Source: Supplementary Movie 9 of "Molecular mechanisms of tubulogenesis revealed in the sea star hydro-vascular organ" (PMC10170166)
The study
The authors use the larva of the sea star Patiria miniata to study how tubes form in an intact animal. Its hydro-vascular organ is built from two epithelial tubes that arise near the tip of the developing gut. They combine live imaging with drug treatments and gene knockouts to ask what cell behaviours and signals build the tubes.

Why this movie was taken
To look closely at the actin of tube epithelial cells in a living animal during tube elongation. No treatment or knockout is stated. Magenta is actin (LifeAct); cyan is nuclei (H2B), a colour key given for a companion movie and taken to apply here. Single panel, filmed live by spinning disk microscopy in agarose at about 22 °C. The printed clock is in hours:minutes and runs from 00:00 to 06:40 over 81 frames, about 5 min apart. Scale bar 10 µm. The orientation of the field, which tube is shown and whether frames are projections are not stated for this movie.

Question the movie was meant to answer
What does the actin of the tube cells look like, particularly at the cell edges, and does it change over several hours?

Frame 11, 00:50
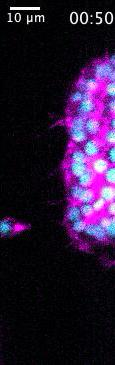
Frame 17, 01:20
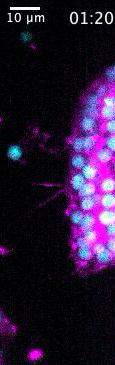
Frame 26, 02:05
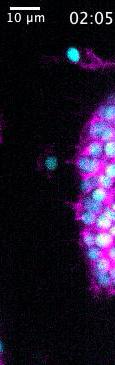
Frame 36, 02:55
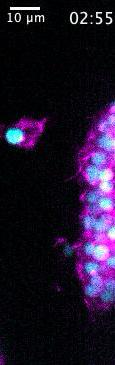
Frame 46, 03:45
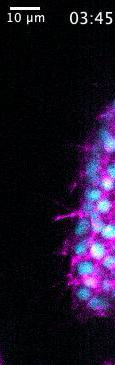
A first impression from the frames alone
Basal spikes rebuilt repeatedly at one cortical site, with lifetimes from minutes to about 50 min. Seen: after allowing for wall movement, spikes at 00:35, 01:05, 01:55 and 03:25-04:40 fall at nearly the same wall site. The last has an actin-dense base. Inference: a patch of basal cortex, perhaps one cell, keeps a memory for actin nucleation or sits at a matrix anchor. Uniform probing by all cells would not predict this.

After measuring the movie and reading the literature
One tube wall spot regrows spikes, unremarkably
Thin actin spikes on one growing sea star tube reappear at about the same spot on its wall, but spikes are common enough that the returns are no more frequent than chance; the one unusual detail is a single spike-bearing base that lasted over an hour.

The memory claim needs spikes to return to one wall place more than chance predicts. That test came out negative here, and whether one cell owns the place, or matrix anchors it, cannot be tested without membrane or matrix label. Everything below concerns one site on one tube; Movie 10 is the same recording and Movie 3 could not be straightened.

The observation itself is right. Spikes are present at all four times named. In coordinates fixed to the moving wall, 22 of 22 spike bases lie within 3.3 µm, although the wall moved about 20 µm. Window choice shifts the tracks by up to 7 px. The detector merges the first two times, leaving three episodes. The last is visible for about 75-85 min, longer than reported, though the detector catches it in 14 of 21 frames. Its base carries two diverging filaments, then one, then several; frames 5 min apart cannot separate turnover from bending.

The interpretation does not follow. The wall bears 31 episodes in f6-67. At its best place there are five separate episodes against 4.6 expected, p=0.52, and returns across the wall are not significant in any of 18 settings, p 0.05-0.60. Occupied time at the best place is above chance with my mesenchyme mask (p 0.007-0.033), borderline without it (0.046-0.073), and not significant when the one long episode is removed (0.54, 0.20). Power to find one reused site is only 0.48, so memory is unproved rather than disproved.

Evidence on a single owner cell is mixed. Nuclear signal behind the site falls by about 02:10-02:30 and again at f41-51, but it dips already at f13 and rises at f34-40. Basal actin drops to ordinary levels at several frames of the quiet gap but is high at f34-35, and a weak spike occurs at f33. Nuclei can leave the focal range while cells keep their bases.

The paper reports these dynamic filopodia (text; Fig. 2i) and, in fixed tissue, a protrusion at a laminin gap (Fig. 2j,k). Reused laminin gaps are therefore a fair rival, although Fig. 1i,j describes continuous laminin at larval stages. I found no lifetimes or site tracking in what I read. What is left as new is one long-lived spike base. Faster 3D imaging with mosaic membrane label and labelled laminin, over several tubes, would decide.

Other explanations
(1) Reused gap or weak place in laminin, about 20%. For: Fig. 2j,k shows a fixed tube with a protrusion at a laminin gap and the text says several areas lack laminin. Against: Fig. 1i,j legend calls the layer continuous at larval stages. Untested: no matrix label in the movie.
(2) One cell with cortical memory, about 8%. Against: nuclear signal at the site, 1.1-1.66 of wall mean at f5-11, is 0.62-0.77 at f26-31 and 0.32-0.88 at f41-51; rim actin falls to rank 0.36-0.54 at f30, 32, 33, 39. But this is mixed: nuclear signal is already 0.73 and 0.89 at f13 and f15, returns to 1.03-1.63 at f34-40, and rim actin is high at f34-35. A nucleus may leave the plane while its cell keeps the base. Not excluded.
(3) Cell border as the site, about 5%: fits f41-43, not f8-17, where a nucleus lies directly behind.
(4) Drift, projection or mesenchyme artefact, about 2% for the spikes themselves (z up to 42). Projection is not stated for this movie, so spikes at different depths could be merged into one 'site'.

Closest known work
Nearest: PMC10170166 (opened): same movie, reports the dynamic basal filopodia and laminin gaps. Left as new: only wall-fixed positions and the roughly 75-85 min base, in one site. PMC10605924 (opened passages): cancer spheroid protrusions through basement membrane extend, retract and are followed by new ones; larger, no site tracking. PMC8394122 (opened one passage): actin microspikes through basement membrane with spatial 'hot spots'; not recurrence in time. PMC9498339 (opened passages): actin widens basement-membrane holes. PMC2910478 (opened passages): stationary filopodia in cultured cells. Miller, Fraser and McClay 1995 on sea urchin thin filopodia: seen only in a reference list, not read.

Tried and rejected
Epoch correlation of occupancy with circular shifts: r 0.01-0.33, p 0.13-0.41. Steady basal actin through the quiet gap: not found, but briefly high at f34-35. Nuclear identity by montage and signal: mixed. Occupied-time excess: did not survive dropping either long episode, borderline without the hand mask. Movie 3 kymograph: contour unusable. First random-position run printed nothing and was rerun.

